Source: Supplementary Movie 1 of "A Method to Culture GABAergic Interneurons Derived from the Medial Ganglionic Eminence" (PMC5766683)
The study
The authors set up protocols to dissociate cells from the medial ganglionic eminence (MGE) of E14.5 mouse embryos, a source of cortical and hippocampal interneurons, and to culture, transfect and image them on different substrates.

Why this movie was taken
It is part of the basic characterisation of the cultures, as an example of higher-resolution live imaging of neurites and growth cones (the tips of growing neurites). One cell is filmed at day 5 in vitro (DIV5) on glass coated with poly-L-lysine and laminin. It was transfected at DIV1 with RFP-LifeAct, a fluorescent probe that binds filamentous actin; brighter signal means more labelled actin or a thicker part of the cell. Single panel, shown in grey. Confocal microscope, 63x 1.4 NA oil objective, 37°C with controlled CO2. Genotype is not stated for this movie (probably wild type). Frame interval, total duration and scale are not given, and no clock or scale bar is visible in the frames seen.

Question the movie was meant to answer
How do the shape and the actin signal of the cell's neurites and their tips behave over time, if they change at all?

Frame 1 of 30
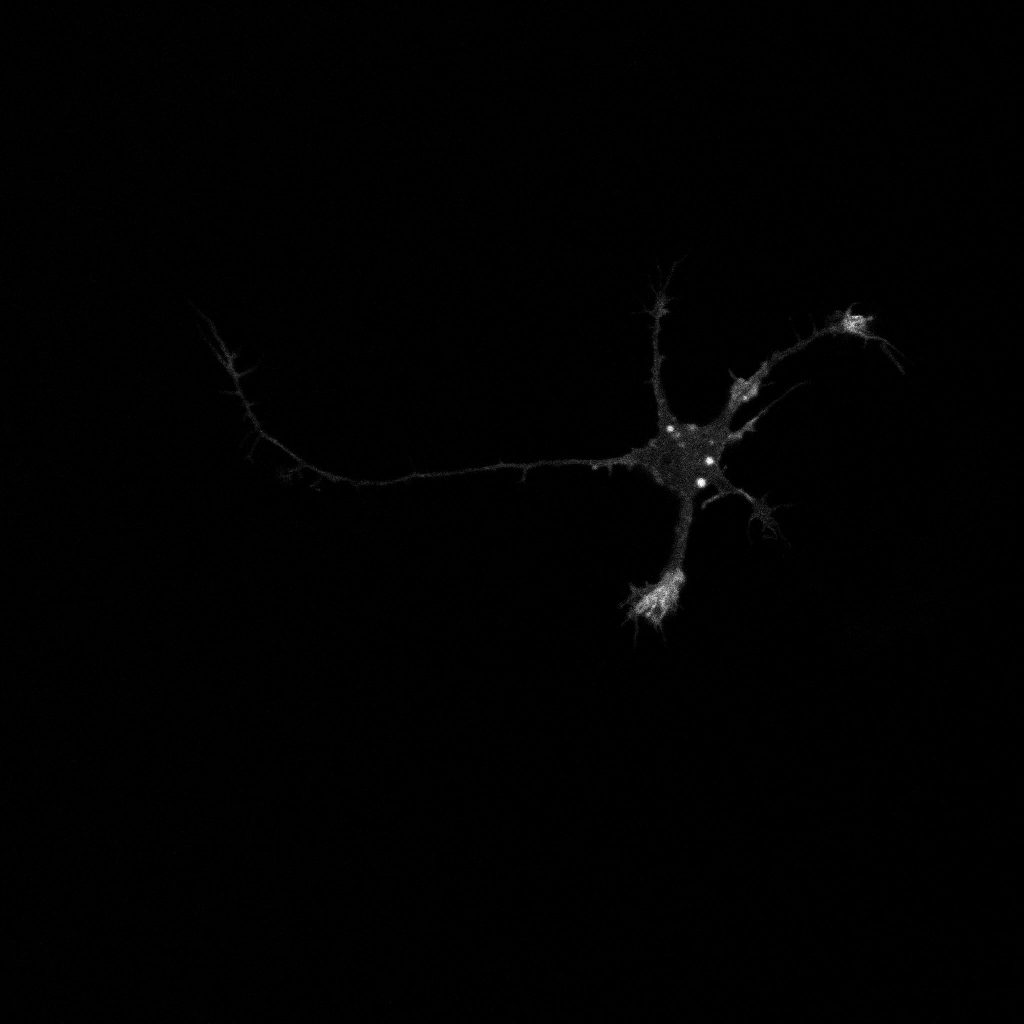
This is a young inhibitory interneuron from the MGE, five days in culture and still building its arbor. Several neurites radiate from its soma; the one that is about three times longer than any other, and thinner, is probably the axon, though no axonal marker confirms it, and the shorter ones are probably future dendrites. In growing neurons generally, microtubules support the shaft while actin drives the tip: filaments polymerise against the membrane, myosin II and filament turnover draw them rearward, and adhesion, here to laminin, converts that flow into advance. The movie asks whether these tips are remodelling or at rest.

At this moment LifeAct is unevenly distributed among the neurites. Two shorter ones end in broad growth cones with bright, meshed or bundled F-actin, and thin filopodia reach well ahead of these cones, so they look equipped for protrusion. The small cone near the soma is dimmer. The long neurite ends in two faint, parallel filopodia and carries fine side spikes and a tiny fan on a short side branch, with no broad terminal cone. The neurite with the distal bright cone also has an actin-rich swelling close to the soma, perhaps a growth-cone-like actin wave or a nascent branch point; only its later behaviour can tell. The round, intense spots in the soma are probably probe aggregates or probe held in lysosomes, rather than filament structures.

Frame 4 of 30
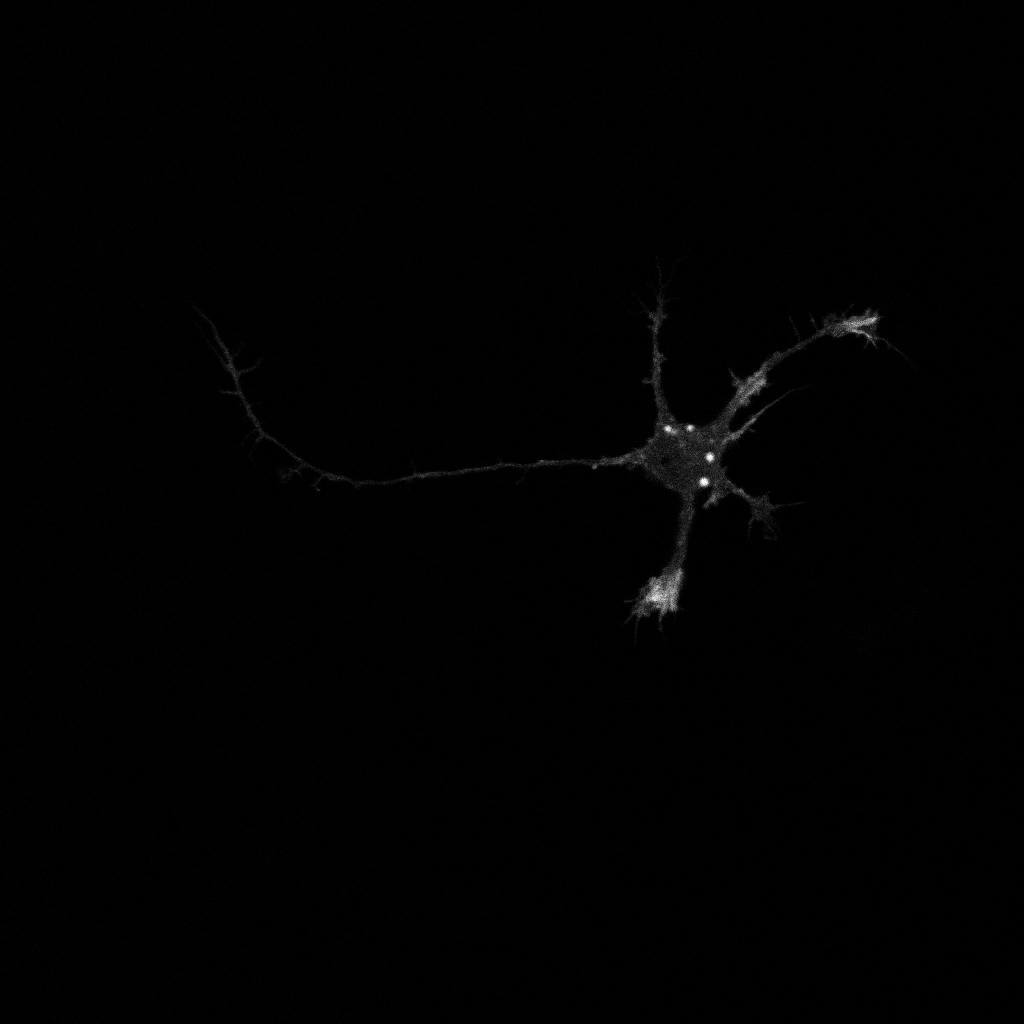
The interneuron is remodelling its tips rather than resting, but unevenly. The distal cone next to the actin-rich swelling has gone from a compact patch to a forward-pointing wedge with F-actin drawn into bundles along its axis, and its dense front has moved ahead slightly: polymerisation there is probably outpacing rearward flow. Ahead of it the cone loses one of two long parallel filopodia, quickly, while the other keeps its tip in place, so that one is probably adhering. The cone below the soma stays where it is, also behind two long filopodia whose tips do not move, while its bundled fan reorganises into a denser central patch, suggesting turnover without net growth.

The swelling itself has stretched along the shaft and its bright material now lies slightly farther from the soma. That favours an outward-moving actin wave over a fixed branch point, though the shift is still small. The long neurite's shaft is stable, with only its side spikes changing.

A bright spot appeared at the base of the long neurite, moved a little outward, then was lost from there, while another appeared in the soma. Such mobility fits transported organelles, probably endolysosomal, better than inert aggregates, although focus changes could contribute.

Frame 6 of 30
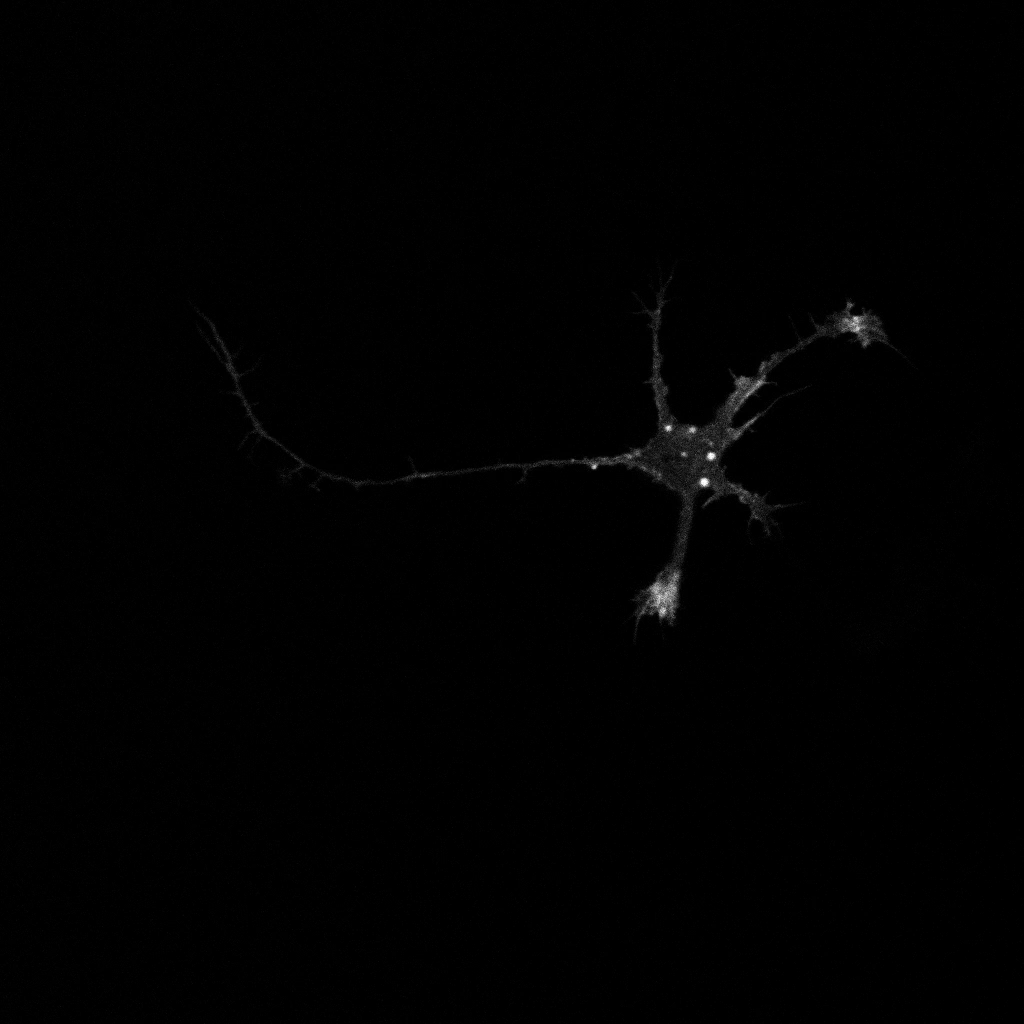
The distal growth cone has switched from directed extension to spreading: its forward-pointing F-actin bundles have given way to a compact central patch, and its edge now fans sideways with short projections. Its front gains little ground. Probably the bundles were disassembled or drawn rearward while new filaments polymerised around more of the margin, as in exploratory phases of other growth cones.

The neurite's swelling now has a broad lobe with spikes on opposite sides, and its brightest material is no farther from the soma. This weakens my earlier wave reading: locally renewed protrusion fits equally well, although slight thickening farther along the shaft keeps a wave possible.

The cone below the soma narrows as its lateral fan draws in, while its actin-rich body reaches slightly farther forward. Beside the small cone's neurite, a ruffled somatic protrusion has thinned to a spike. Actin is thus being reorganised locally at several sites, while the long neurite's shaft stays in place.

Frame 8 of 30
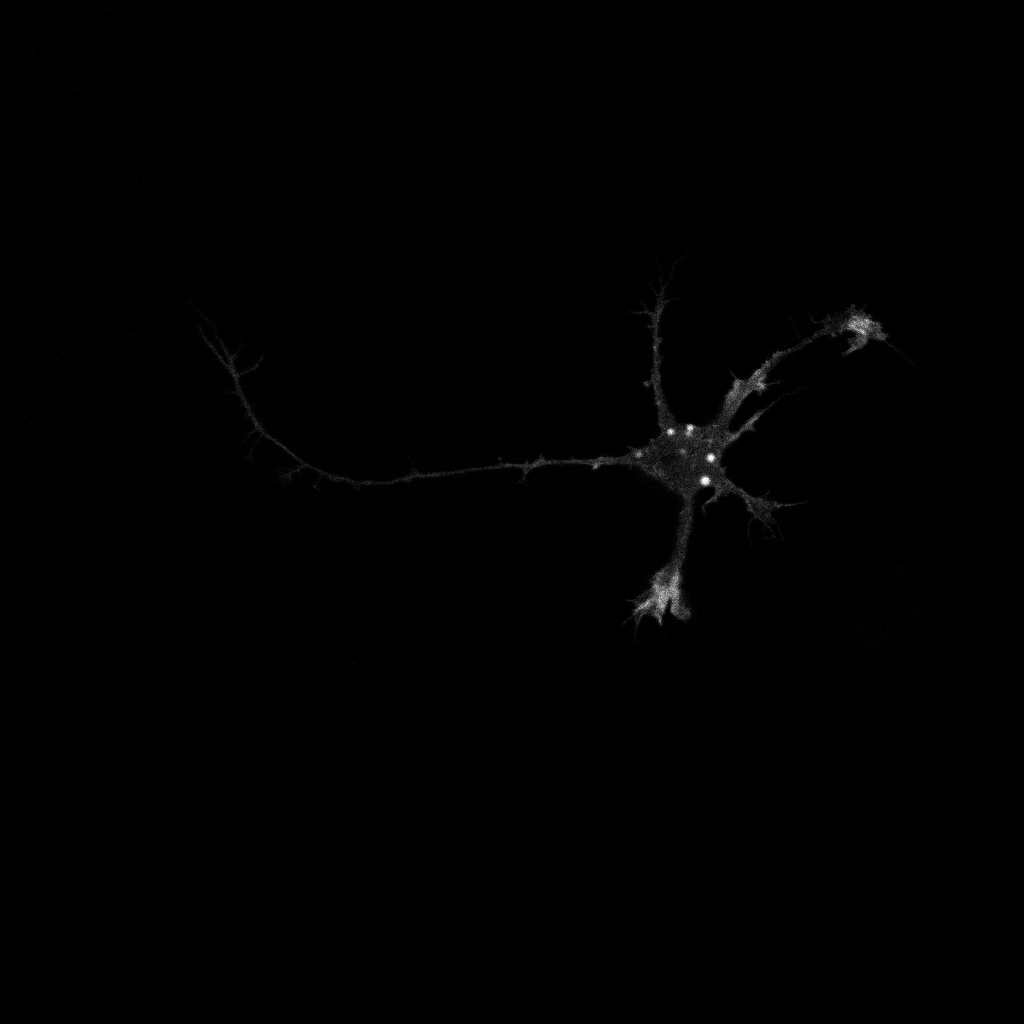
The cone below the soma has reversed its narrowing: it fans out again, resolves into bright F-actin bundles with splayed filopodia, and by now a cleft divides its front into two lobes. Its leading edge gains little ground, so the cone is probably protruding on both flanks while the sector between is drawn back or fails to protrude. Splits like this can precede branching, but in hippocampal neurons branches begun by growth cone splitting are at high risk of collapse within hours [PMC8714070], so this is no branch yet. The distal cone also stays put, first sending out a spike on one flank, then broadening there into a lobe that curves back toward the soma.

The actin-rich swelling has divided into two patches, yet its opposing spikes keep their places. This favours local protrusion at anchored sites over a travelling wave.

The probable axon is livelier than before: a cluster of short spikes forms midway between its first bend and the soma. Near its far end a side filopodium brightens, but its tip lies where it did before, so this is probably more F-actin in a standing filopodium rather than elongation. The shaft holds its course, consistent with local actin nucleation on a stable, probably microtubule-supported core.

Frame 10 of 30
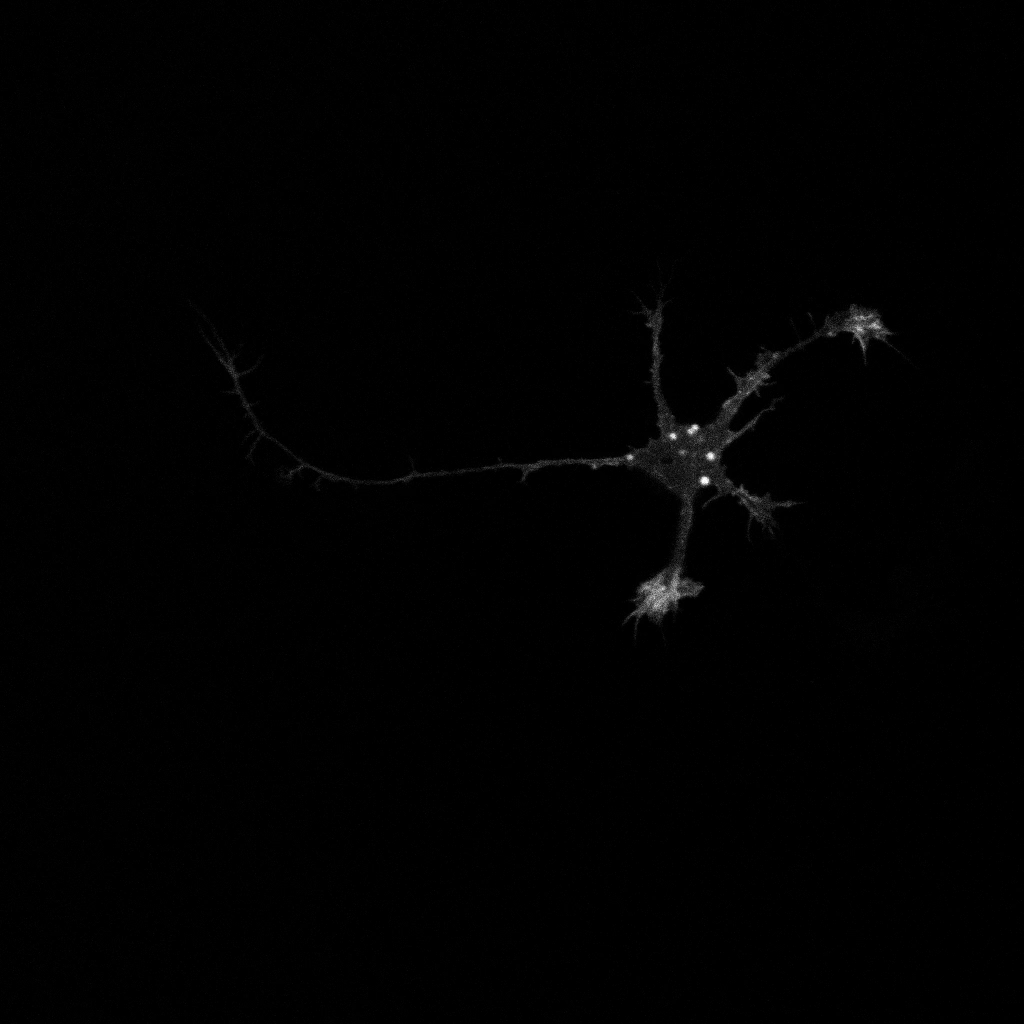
The cone below the soma has resolved its split without branching. Its cleft filled with a dense F-actin meshwork while the lobe beyond it thinned to a sideways spike; a flat lobe now stands on that flank, closer to the neck and reaching farther sideways. Probably the lobe's veil was first drawn in around a bundled rib, and branched actin then filled a new veil. The cone is sampling a sideways direction while the tip as a whole gains little ground. The distal cone also stays put, its backward-curving lobe replaced by filopodia that leave one stout spike on the same flank.

The actin-rich swelling dims and spreads outward, with a small spiky lobe now at its far end. This partly revives the wave reading, though spikes persist nearer the soma. The thin process beside it abruptly loses about a third of its length and gains a kinked tip, while the small cone brightens with clearer bundles.

Along the probable axon, the spike cluster shrinks to one main spur, so most of those protrusions were transient. A spot at its base moves outward and brightens, and a somatic pair separates and closes again, supporting mobile organelles.

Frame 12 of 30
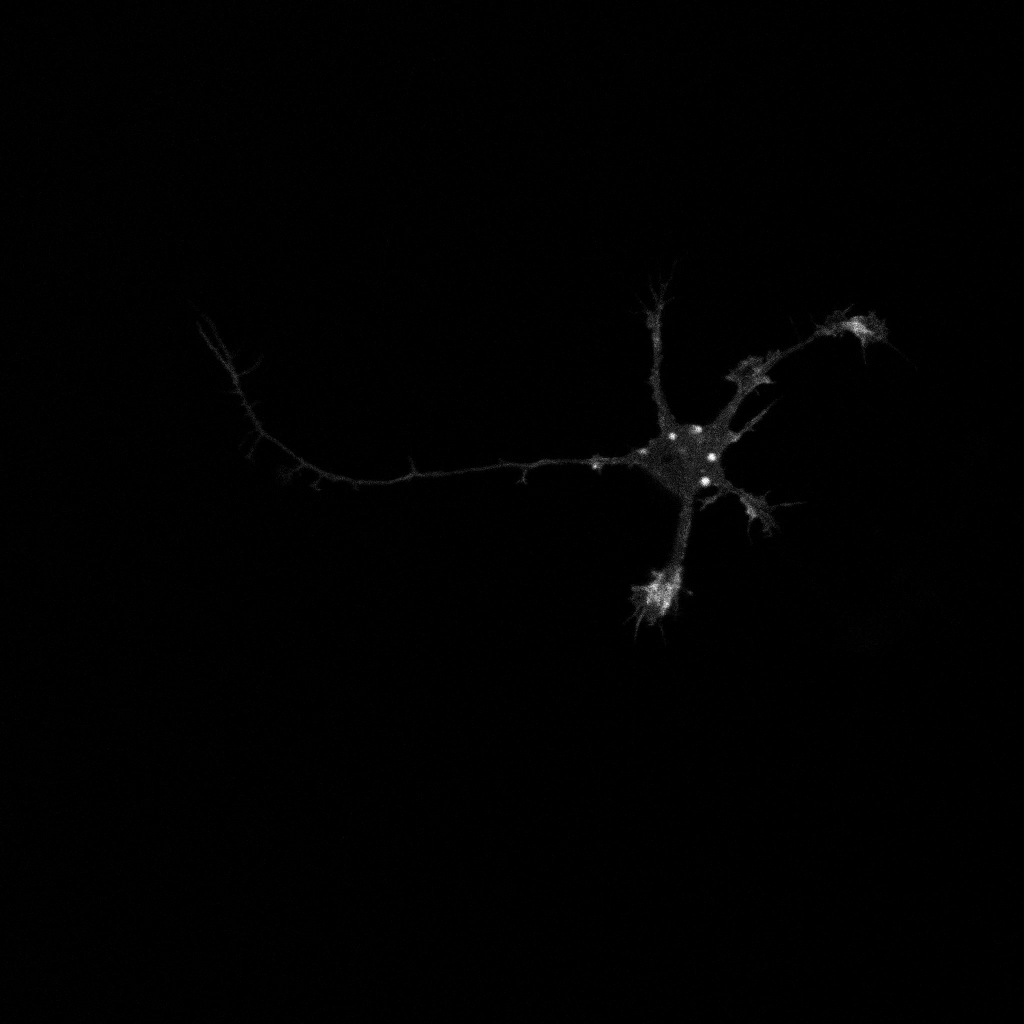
The interneuron is withdrawing a sideways exploration: the cone below the soma loses the flat lobe it had just built, quickly at first, leaving only a faint remnant at the flank. Its F-actin gathers into bright patches and bundles in the remaining body, so filament disassembly or myosin-driven retraction, perhaps with weak adhesion, probably undid the lobe. Its two long forward filopodia keep their tips in place, so the loss is confined to the veil. The distal cone concentrates F-actin in a central band behind a dimmer, spiky margin and does not advance.

The actin-rich swelling flares into a broad, flat lobe facing a long spike across the shaft; the lobe then frays outward as the spike shortens, while the shaft on its soma side becomes smoother. Its centre has shifted outward, strengthening the wave reading, though the area of bright F-actin is shrinking and local disassembly behind it fits too. The small cone near the soma builds a dense F-actin patch at its neck.

The spot at the probable axon's base appears to move back into the soma, consistent with bidirectional organelle transport. Another farther out brightens nearly in place beside a small protrusion, so it may be an actin patch instead. The axon's shaft remains stable.

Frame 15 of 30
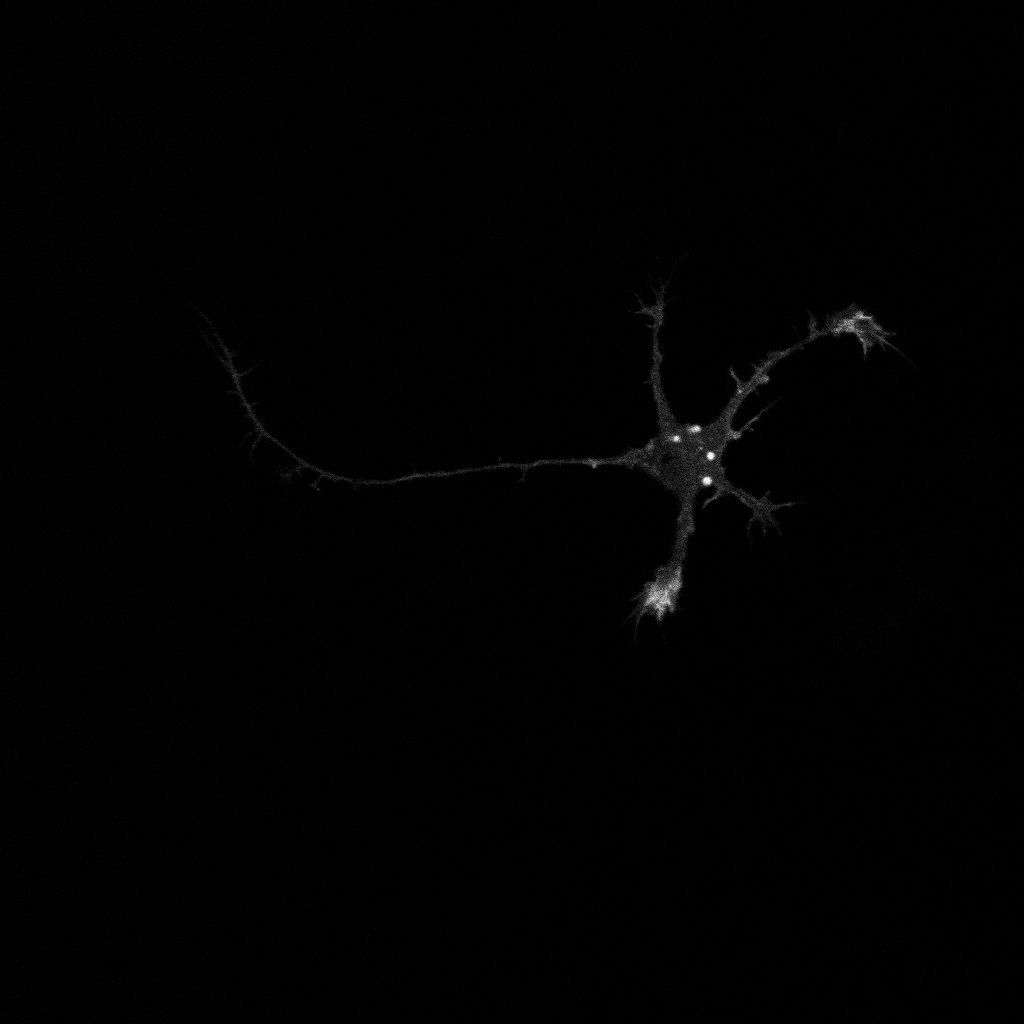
The interneuron is dismantling the actin-rich swelling, which collapses mostly in place. Its broad lobe first breaks into a spike and a smaller outward patch, then shrinks until a slim shaft remains with one stout spike and low bumps. The brief outward patch fades without reaching the distal cone, so this looks more like a local burst of branched actin that disassembled than the wave I favoured, or a wave that died on the way. The remaining spike is no new product: its tip stands where it did before the burst. No branch has formed here so far.

Elsewhere, the distal cone opens its central F-actin band into splayed bundles, and its rear narrows toward shaft width while its front gains slightly, perhaps early consolidation. The small cone by the soma loses its dense patch and thins to a filopodial star, whereas in the neurite opposite the cone below the soma, two side filopodia that were faint at its tip brighten and thicken at their bases without reaching farther.

Along the probable axon, the midway spur regresses. The patch nearer the soma dims in place with its small protrusion, supporting actin rather than an organelle.

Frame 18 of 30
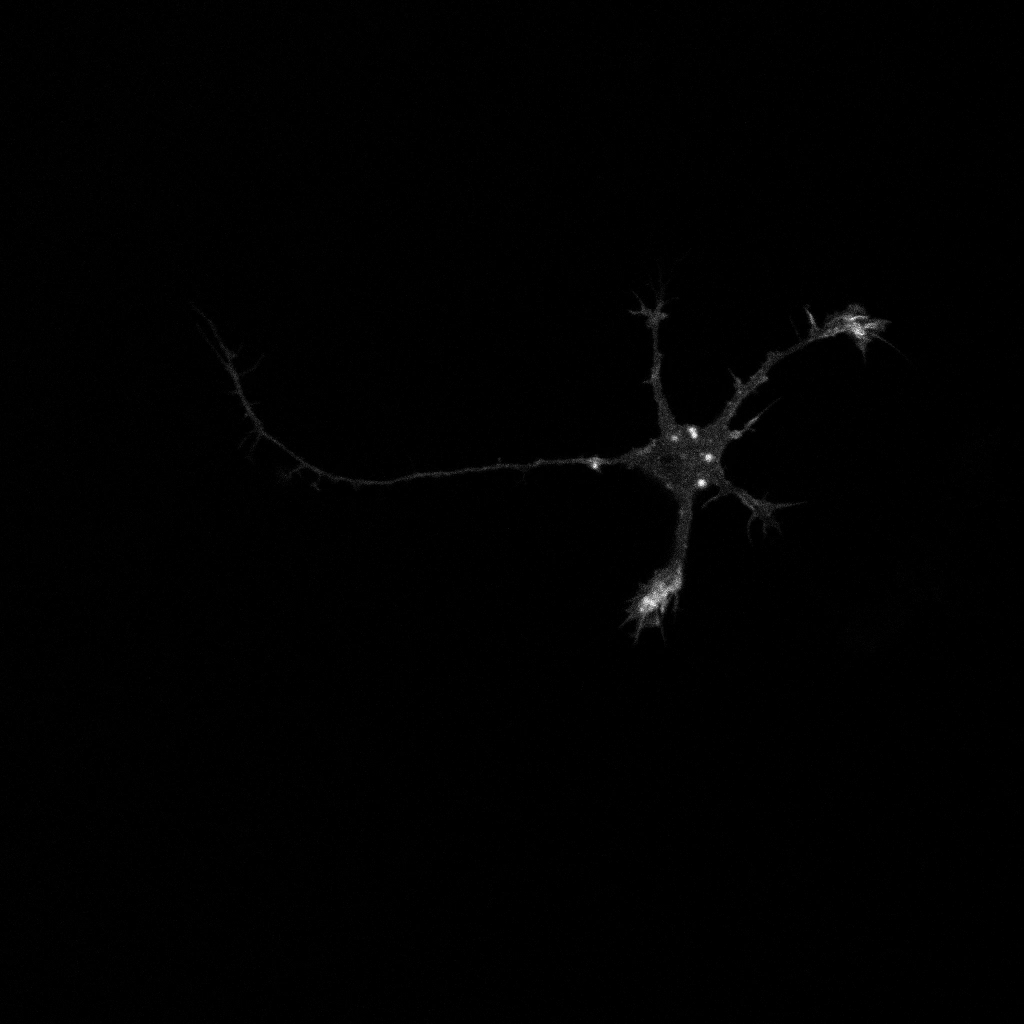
The cone below the soma is redirecting its F-actin along an oblique axis. Its compact fan lengthens away from the soma, and by now bright bundles and patches gather nearer the front on one flank, with a dim veil filling the space between two standing filopodia ahead. Polymerisation is probably favoured in that sector, but the filopodial tips do not move and the dense front gains little, so this is reorientation more than growth.

The distal cone first condenses its bundles, then spreads into a mesh, then bundles again without advancing, so the consolidation I suggested is not progressing; it now holds more bright F-actin than at any earlier time. A filopodium at its rear shoots out to more than twice its starting length and then largely shortens, fitting rapid assembly followed by disassembly or retraction. The former swelling stays slim, with no new actin burst.

At the probable axon's base, the patch re-brightens in place to its strongest so far as a small spur grows, strengthening the case for a recurrent actin site, while the midway spur all but disappears. The close pair in the soma turns relative to each other, fitting mobile, possibly tethered organelles.

